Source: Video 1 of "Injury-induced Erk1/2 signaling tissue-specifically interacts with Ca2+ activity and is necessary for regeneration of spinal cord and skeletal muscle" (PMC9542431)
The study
The authors amputate the tails of Xenopus laevis larvae, which can regrow them, and examine calcium activity and Erk1/2 signalling in spinal cord and muscle-associated tissues after injury, and whether the two pathways interact.

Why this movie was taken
It is an example from the live-imaging experiments on the acute period after amputation. A stage-39 control larva (no pathway inhibitor) expresses the calcium sensor GCaMP6s globally (green, brighter when calcium rises). The larva was anaesthetised, cut at about the midpoint of the tail, washed, and imaged in agarose from the side with a fluorescent macroscope at 25x. Because the tissue is opaque, the cells seen are mainly those lateral to the axial musculature. The single view shows the tail immediately anterior to the cut; the caption says arrows mark the amputation plane, but none are evident in the first and last frames. Frames are 2 s apart (0.5 Hz), from 10 to 13 min after amputation; x-y resolution is reduced to 10% of the original. The caption gives a 100 µm scale bar.

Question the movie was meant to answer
What calcium activity, if any, do cells in the tail show soon after amputation, and where in relation to the cut?

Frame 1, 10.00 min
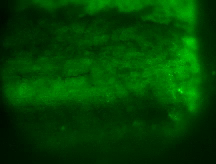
The stump of an amputated *Xenopus* tail is ten minutes into its injury response. It is built around a notochord and spinal cord flanked by segmented muscle, with skin and fin outside. The opaque muscle hides the deeper cord, so most of the cells reporting here probably lie over or beside the myotomes.

Resting cells keep cytosolic calcium near 100 nM by pumping it out or into the endoplasmic reticulum. Cutting tears membranes and lets calcium in, while ATP and other signals from damaged cells can trigger store release in intact neighbours. GCaMP6s brightens when calcium binds its calmodulin domain, so the experiment can ask whether surviving cells go on firing transients after the initial insult, and how close to the wound they do so. In other systems, such signals help drive wound closure and may feed into Erk.

At this moment the signal is strongest in a ragged band of tissue along the cut face, with small bright spots just anterior to it, while the muscle farther forward is mostly dimmer and patchy. This fits raised calcium in wound-edge cells, but one frame cannot separate that from uneven sensor expression or bunched, thicker tissue. Only changes over time will reveal active signalling.

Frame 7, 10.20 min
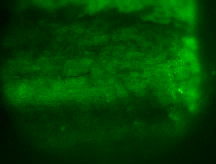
Single cells in the stump are already firing small calcium transients, each on its own. In the ventral flank, a little under halfway from the cut to the anterior limit of view, one cell's GCaMP6s signal jumped by about a fifth within 2 s at 10.10 min and was back near its starting level by 10.20. Weaker rises came at 10.07 to 10.13 in another ventral flank cell far forward and in two dorsal flank cells, one close to the wound-edge tissue. Tissue around each stayed unchanged, so no wave is leaving the cut. At the cut face just dorsal to the bright band, and in the ventral fin near the cut, small patches lost signal over the same seconds, as if finishing rises that began before recording.

A jump within 2 s and a decay over several more suit channel opening or store release followed by pumping, not a torn membrane. In *Drosophila* epidermis, wound calcium takes about 15 min to resolve and some cells oscillate meanwhile (PMC3629559), so ongoing transients at 10 min are plausible here too.

The bright spots near the cut and most of the wound-edge band barely change. They may be damaged cells that cannot clear calcium, static debris, or simply thicker or more strongly labelled tissue.

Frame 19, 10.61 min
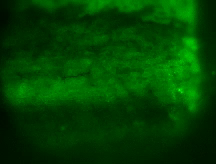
Calcium activity continues as faint, isolated events while the wound edge begins a slower rise. Far forward on the dorsal flank, one cell flashed at 10.34 min and was nearly back to baseline within about 4 s. A mid-flank cell rose and fell more slowly around 10.51, and a patch in the ventral fin near the cut brightened at about 10.50. At the cut face, just dorsal to the bright band, another small patch rose over about 10 s and peaked near 10.47. None spread forward as a wave.

The posterior corner of the dorsal wound-edge patch gained about 6% in a step between roughly 10.35 and 10.54 and kept it. A rise held this way fits cells in which entry or store release has outpaced pumping; tissue thickening or a local focus change could look similar. The rest of the band and the bright spots change little.

The tissue scrap at the ventral end of the cut has dimmed by about 8% since 10.00, a steady decline larger than its flicker. Its cells could be recovering calcium balance, leaking sensor or moving out of focus. The muscle shows no broad activity, though anaesthetic, if any remains, could suppress excitation.

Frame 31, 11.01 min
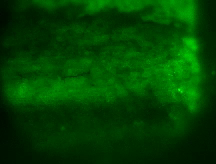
Two separate sites fire within the same 2 s at 10.84 min, one on each side of the tail axis. The ventral fin patch near the cut jumps by about 15% and recovers in roughly 8 s, its second clear pulse, 20 s after the one at 10.50. The dorsal flank cell close to the wound-edge tissue also fires again, having pulsed at 10.10. Tissue between them stays quiet, so the shared timing is probably coincidence.

Repeated pulses that each recover show cells with working pumps and a reloading calcium source. IP3-driven store cycling would suit this, and cells in wounded corneal endothelium oscillate this way (PMC6409003), but the movie cannot identify the mechanism.

The dorsal wound-edge patch holds its earlier gain, then rises again by about 4% at its posterior corner from about 10.9 min. Its outline does not shift measurably, so there is no direct sign of the cells pulling together. A small sustained calcium rise is a good candidate, with tissue thickness and focus still possible. The flank as a whole holds steady, which argues against a change in illumination.

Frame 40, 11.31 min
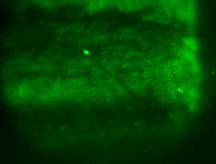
One cell on the dorsal flank, more than halfway from the cut to the anterior limit of view, fires the strongest calcium transient so far. It was indistinguishable from its surroundings at 11.25 min, bright at 11.28 and brighter at 11.31, when its GCaMP6s signal was nearly three times baseline. It brightens in place, which argues against drifting debris, and its neighbours stay dark.

Its distance from the wound makes direct leak through a cut membrane unlikely. Opening of plasma-membrane channels or release from the endoplasmic reticulum, perhaps prompted by a diffusing damage signal such as ATP, would suit this speed, but spontaneous firing is equally possible. The compact outline is unlike a long muscle fibre. Skin is one candidate, since multiciliated skin cells of younger *Xenopus* embryos fire spontaneous calcium bursts (PMC11942550), but its type is unproven.

A second kind of response starts too. On the mid-flank, about a third of the way forward from the cut, a small irregular cell rises by about 15% between 11.05 and 11.15 and holds that level. Far forward, one flank cell gives a weak pulse at 11.15 and a ventral fin patch brightens for about 20 s. The dorsal wound-edge patch pauses after a small gain at 11.05.

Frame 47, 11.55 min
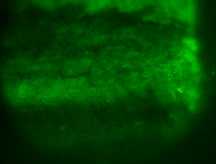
The dorsal flank cell clears its calcium almost to the starting level without any neighbour following, while four other sites fire late in the interval. Its GCaMP6s signal was highest at 11.31 min, fell by nearly half in 2 s and by about 90% in 6 s, and almost merged with its surroundings by 11.55.

Recovery this complete means the cell kept an effective membrane barrier and working clearance, probably through plasma-membrane calcium pumps and SERCA reloading the endoplasmic reticulum. That argues against a dying or torn cell, which should stay bright. The sensor releases calcium slowly, so the true fall was probably somewhat faster. The decay does not reveal whether the calcium came from outside or from stores.

At 11.52 an anterior flank cell and a ventral fin cell each pulse. At 11.55 a dorsal flank cell near the cut pulses, and the ventral fin patch near the cut fires again, 43 s after its 10.84 pulse. They are widely spaced, with no front linking them. The mid-flank cell still holds most of its raised signal.

The dorsal wound-edge patch brightens by about 6% at its posterior corner without its boundary moving, which favours rising calcium or thicker tissue over visible contraction.

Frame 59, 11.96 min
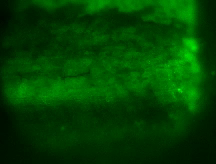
Scattered cells fire from the wound margin to the far anterior flank. At the cut face just dorsal to the bright band, a small patch rises by about a quarter from 11.5 min, holds for some 10 s and is nearly recovered by 11.96. This is a clear, reversible calcium rise at the wound edge itself, and it lasts longer than most flank pulses.

Elsewhere, a ventral flank cell pulses at 11.58. At 11.85 a cell far forward on the dorsal flank jumps by more than half in a single 2 s step, stays up for three frames and is back by 11.96. Over 11.85 to 11.89, a ventral fin cell and a second dorsal flank cell also fire, and the ventral flank cell that pulsed at 10.10 fires again. Each stays in place and its surroundings do not follow. Their scatter suits independent firing, through local store release or channel opening, better than a signal front sweeping from the cut.

The dorsal wound-edge patch gains another 4% or so at its posterior corner, and the patch just ventral to it brightens as well. The gap between them stays as it was and neither outline shifts measurably, so the rise needs no contraction; calcium, thickness and focus remain candidates.

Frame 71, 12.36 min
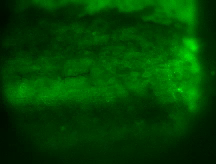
A small dorsal flank cell well anterior to the cut fires its second calcium transient, having pulsed at 11.89 min. It rises within about 4 s, is highest at 12.33, a third above baseline, and is already falling at 12.36. Two recoverable pulses about 26 s apart in one place show a living cell that refills its calcium source and can respond again.

Other cells fire separately. The most dorsal event of the interval begins at 11.99. At 12.02 a cell at the anterior margin of the wound-edge tissue flashes by about a fifth and is almost back within 6 s, so brief firing also occurs close to the cut. A cell along the ventral margin of the flank rises around 12.19 for about 10 s. The ventral fin patch near the cut pulses again at 12.26, 43 s after its previous pulse; that regularity hints at an internal oscillator, such as cyclic store release and refilling.

At the dorsal wound edge, the bright patch gains a further 3% at its posterior corner. The dim oval just ventral to the bright cells keeps the same contrast it had at the start, so it is more likely a standing low-signal cell or gap than a new opening. No wave crosses the muscle.

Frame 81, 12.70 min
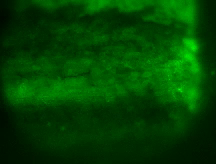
The dorsal flank cell clears its second transient by about 12.43 min and fires a third, weaker one at 12.60, about 16 s after the last peak. Its repeated firing with quick recovery makes cyclic release and refilling of stores, or repeated channel opening, more likely than damage, though the source is unproven.

In the ventral fin, far anterior to the cut, two neighbouring cells fire in turn: one peaks at 12.53 and fades within about 6 s, the other jumps at 12.63, peaks at 12.66 and is falling at 12.70. Each brightens and decays in a fixed place, which argues against a drifting particle. Passing of a signal from one to the other is possible, but two cells are too few to show it. A ventral flank cell also flashes by about a quarter at 12.56 and recovers over about 8 s.

At the end, activity returns near the wound: the dorsal flank cell close to the wound-edge tissue fires again, and the patch at the cut face just dorsal to the bright band starts a second steep rise. The dorsal wound-edge patch now holds its raised level without spiking, as if its slow rise has levelled off.

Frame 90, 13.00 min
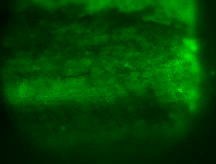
A cell on the mid-flank, about a third of the way forward from the cut, raises its calcium for a second time and keeps it high. It had risen modestly and lastingly from 11.05 min. Now its GCaMP6s signal climbs from about 12.70 to 13.00, to roughly a quarter above its level at 12.5, and a short process lights up with the body. Continued entry or repeated store release could balance pumping here. The branched outline is unlike a muscle fibre and suggests a muscle-associated cell, though its type is unproven. Its neighbours do not follow.

Briefer firing goes on around it. A dorsal flank cell rises by over a third at 12.76 and recovers in about 12 s. A far anterior dorsal flank cell peaks at the same time but decays slowly and remains raised at 13.00. The cut-face patch dorsal to the bright band peaks at 12.73 and falls. An anterior ventral flank cell pulses at 12.87, and the ventral fin patch near the cut fires again at 12.93, 40 s after its last pulse.

The dorsal wound-edge patch stays at its raised level with an unchanged outline. By 13 min, many cells near and far from the cut have fired separately, and no travelling wave has appeared.

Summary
The amputated tail must reseal its cut surface while surviving cells restore calcium balance. From 10 to 13 min, GCaMP6s showed two patterns. In the first, single cells fired on their own throughout: at least 30 transients at more than 25 places, in the dorsal and ventral flank, the ventral fin and at the cut face, beginning by 10.07 min. Most were small, rising within about 2 to 6 s and recovering in 4 to 12 s. The strongest, in a dorsal flank cell at 11.31 min, nearly tripled its signal and lost about 90% of the rise in 6 s, so its membrane and pumps probably worked. Several cells fired repeatedly. A mid-flank cell instead gave long rises, from 11.05 and again up to 13.00.

In the second, the dorsal wound-edge patch brightened slowly, about a quarter at its posterior corner, in steps from about 10.35 to 12.4 min, then levelled off. Its outline did not measurably move. Rising calcium, thickening and focus change all remain possible. No wave or muscle-wide activity appeared.

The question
Yes: cells show frequent but mostly weak calcium activity 10 to 13 min after amputation, both near the cut and far anterior to it. The best evidence is the dorsal flank transient (11.28 to 11.42), the far anterior flank flash (11.85 to 11.92), the flash at the margin of the wound-edge tissue (12.02), the cut-face rise (11.5 to 11.96) and the repeating ventral fin patch near the cut. Their timing fits independent firing, with no clear change in rate across the three minutes. Events were not obviously concentrated at the cut, but the bright, speckled tissue there hides weak ones. Sustained calcium in the wound-edge band is unproven. The movie has no uninjured comparison, cannot show that injury caused the events, and misses the first 10 min and deeper cells.

In *Drosophila* epidermis the wound calcium signal resolves over about 15 min, at the margin last, with some cells oscillating meanwhile (PMC3629559); this stump could be in a similar late phase, but that is a guess.

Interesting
1. A ventral fin patch near the cut pulsed at 10.50, 10.84, 11.55, 12.26 and 12.93 min, the last four 40 to 43 s apart. A dorsal flank cell fired at 11.89, 12.33 and 12.60. I am confident they repeat, less so that they are rhythmic. Store cycling would fit, as would spontaneous bursts like those of multiciliated skin cells in younger *Xenopus* embryos (PMC11942550). Longer recordings with uninjured controls, cell-type markers, calcium-free medium and SERCA or IP3-receptor block would separate these.

2. The dorsal wound-edge patch brightened stepwise without visibly shrinking. Wound lysate and ATP contract *Xenopus* embryonic epithelium (PMC12516192), so contraction too small to see here could take part. I am confident of the brightening but not its cause. The dim oval beside it kept its contrast from 10.00 min, so it is not a newly opened gap. A calcium-insensitive red membrane reporter, confocal stacks and myosin inhibition would separate calcium, shape and focus.

3. The tissue scrap at the ventral wound margin lost about a fifth of its signal by 13.00, and a nearby ventral fin patch about a quarter, while the field as a whole brightened by 1%, so general bleaching is unlikely. Their cells might be restoring calcium, losing sensor through torn membranes or moving out of focus. My confidence in a biological cause is low. A co-expressed red protein and a dye that enters damaged cells would distinguish these.

